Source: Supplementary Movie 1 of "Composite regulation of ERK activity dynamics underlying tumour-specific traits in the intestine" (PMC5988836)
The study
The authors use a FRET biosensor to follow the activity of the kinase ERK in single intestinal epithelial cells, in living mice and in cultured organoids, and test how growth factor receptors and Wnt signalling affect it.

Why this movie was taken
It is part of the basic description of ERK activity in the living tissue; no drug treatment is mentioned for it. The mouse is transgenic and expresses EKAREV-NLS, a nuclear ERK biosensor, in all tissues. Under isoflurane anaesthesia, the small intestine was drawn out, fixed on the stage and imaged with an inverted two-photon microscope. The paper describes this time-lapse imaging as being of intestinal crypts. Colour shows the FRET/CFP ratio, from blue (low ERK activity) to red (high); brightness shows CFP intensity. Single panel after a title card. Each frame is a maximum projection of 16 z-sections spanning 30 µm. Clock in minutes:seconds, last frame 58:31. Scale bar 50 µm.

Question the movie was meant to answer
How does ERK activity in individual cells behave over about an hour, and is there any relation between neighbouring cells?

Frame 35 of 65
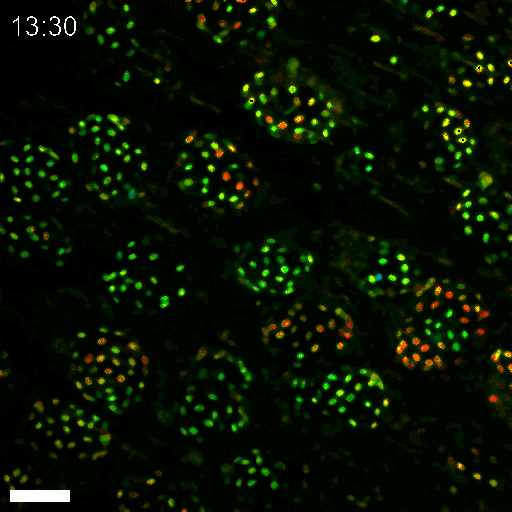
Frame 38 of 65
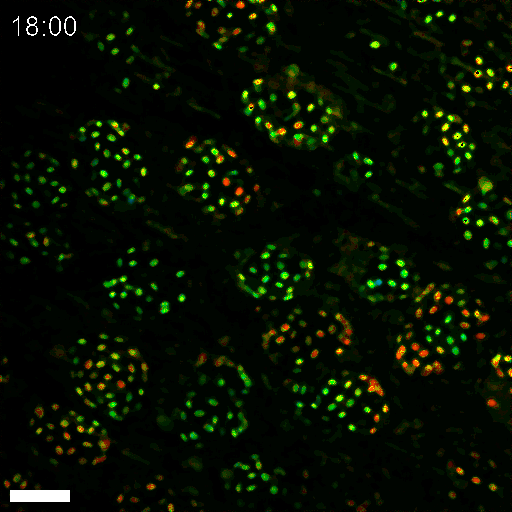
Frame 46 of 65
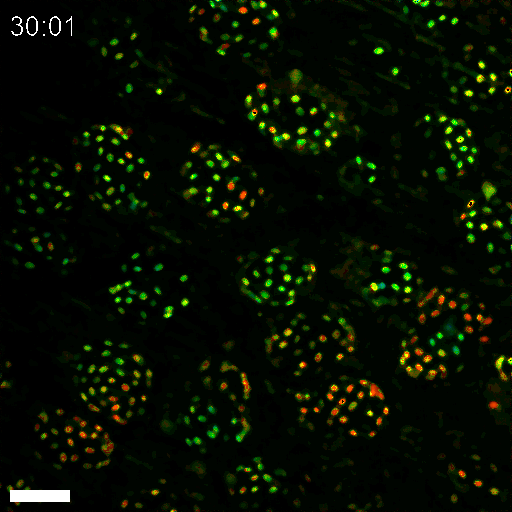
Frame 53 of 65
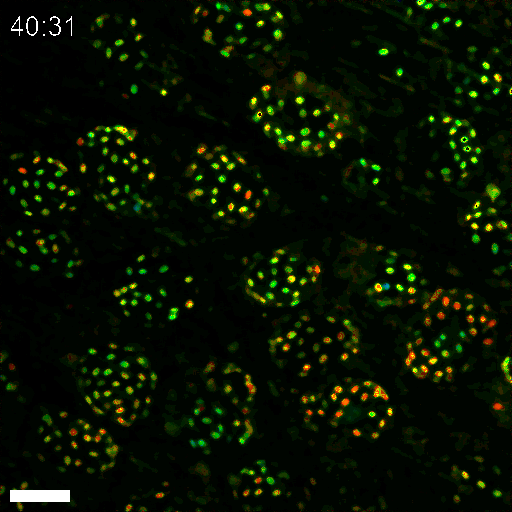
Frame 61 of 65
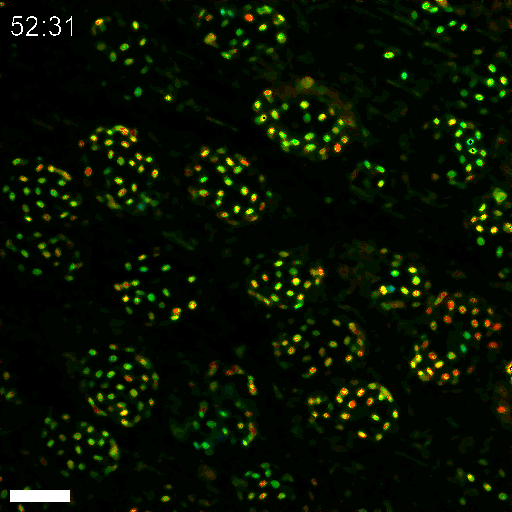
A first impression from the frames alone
Quiet central nuclei lose their compact signal one after another inside a ring of active cells. Seen: several low-ratio central nuclei turn into a dim, low-ratio haze between 25:30 and about 46:31, and no daughter pair is recognised. The active rim stays high. Established: a nuclear sensor spreads through the cell when the nuclear envelope breaks down in mitosis, and also after nuclear rupture or death. Inference: so many losses in one small, persistently low-ERK group could mean clustered divisions, clustered damage, or low-ERK cells being less protected. The last would be a notable link between ERK state and cell fate.

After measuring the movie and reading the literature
Cells at crypt bases burst in small clusters
In 3 of 12 crypts examined in one film of a living mouse gut, about eleven cells near the crypt centre suddenly released their nuclear sensor into a haze and were not seen to recover, most likely through damage or death, and cells with high ERK did this as well as cells with low ERK.

Not tested first: there is no DNA, caspase or membrane dye, only a projected stack from one mouse, and I found no certain mitosis to serve as a positive control. Death is therefore inferred.

What is seen is firm. In the named crypt six adjacent central cells lose their compact nuclear signal between 13:30 and about 46:31 (frames 35, 43, 44, 46 and a pair at 56-57). Each becomes a greenish-blue haze in about 90 seconds, which fades within minutes. Neighbouring nuclei stay sharp, so it is not focus or drift. No daughter pair was seen 28 to 45 minutes after the first four events; the last pair has only 12 minutes of follow-up.

Two more crypts do the same, with about three cells at frames 47-50 and two at 55-56. That makes about eleven events in 3 of 12 crypts. The other nine showed none; two with falling counts were inspected and had no burst. The organoid movie showed none in seven inspected sites.

The second crypt speaks against the reader's main idea. Its two tracked lost cells were high in ERK, having just been crossed by the wave. Pooled, 6 of 9 classed losses were low in ERK, and the rate is higher for low-ERK nuclei (1.79 against 0.47 per thousand nucleus-frames), which favours the reader; but most come from one crypt, so it cannot be generalised. What the events share is a central position in groups.

The best reading is acute damage or lytic death. Deliberate ablation of crypt-base cells makes soluble fluorescence dissipate quickly, and unharmed crypts in that study lost no nuclei in two hours. Here the gut was pulled out, ligated and distended, a plausible but untested cause. Against this reading, the hazes in the second and third crypts persist for 10 to 15 minutes, as a dividing cell's would, and mitosis lasts about an hour in organoids, so mitosis stays open for those cells.

Dying cells can start ERK waves in gut epithelium. Here, in 2 of 2 crypts where order can be judged, the ERK rise precedes the first visible loss. Nor do waves predict loss: another crypt with a wave lost no cells that I could detect.

The paper does not discuss the losses in the passages searched. Figure 1i appears to show the second crypt with the haze at 39 minutes and an empty centre at 57; Supplementary Figure 1d takes a kymograph through the same crypt without comment. The value is a caution about these recordings rather than a new rule linking ERK to survival.

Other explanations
1) Clustered mitosis (about 0.2; most plausible for B, C and the last A pair). For: envelope breakdown spreads an NLS sensor; mitosis lasts about 60 min in organoids and nuclei move apically, so daughters may appear late or out of the volume; persistent haze in B and C. Against: fast fading in A and no pair 28-45 min after four of six events.
2) Leaving the imaged volume (about 0.03): neighbours stay sharp and a haze appears.
3) Reversible nuclear rupture or import failure (about 0.07): no recovery seen, but follow-up is short for about seven of eleven events.
4) Low ERK as a cause of loss (about 0.1): for, 6 of 9 classed losses were low ERK; against, B (2 of 2 high), one C cell intermediate, first A cell only mid-range (hue 96), clustering in one crypt.
5) Losses start the ERK wave: in B the front starts at frames 36-37, before the first loss at 47; in C the rise at 42-44 precedes losses at 55-56. Against in 2 of 2 crypts testable; damage outside the volume not excluded. In A the rim was already high at the start, so order is untestable.

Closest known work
Nearest: PMC6054609 (opened in passages), two-photon ablation of 1-3 mouse crypt-base cells: same place and similar quick loss of soluble fluorescence; differs in being deliberate and without ERK readout, and its control crypts lose no nuclei. What is left as new: unprompted, staggered, clustered losses recorded together with ERK state, in 3 crypts of one mouse.
PMC9499537 (opened): apoptotic cells start ERK waves in human colon monolayers; here the wave precedes visible losses in 2 of 2 crypts.
PMC5702049 (opened): mitosis timing.
PMC5112504 (opened): bladder distension raises ERK in a related sensor mouse.
PMC6387119 (opened): review; passages read do not describe this.
Abstract only: PMC5705649 (ERK 48 h after gut ischaemia), PMC7529418 (nuclear rupture and death); PMC11472926 (reduced EGFR signalling and clustered apoptosis in Drosophila).

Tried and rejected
Haze detector by opening: dominated by clock, scale bar and drift. Tracking plus halo change recovered the visible events. (236,178) frame 46: small nucleus sliding behind another; (226,14) frame 63: ambiguous merge at the edge; births at (259,296)/(249,292): splitting of a wall strip. Organoid losses: linking errors. First tracker failed on a library argument. Falling count in the top-middle crypt: slow fading of one elongated nucleus, not a burst. Losses triggering the wave: wrong order in B and C.

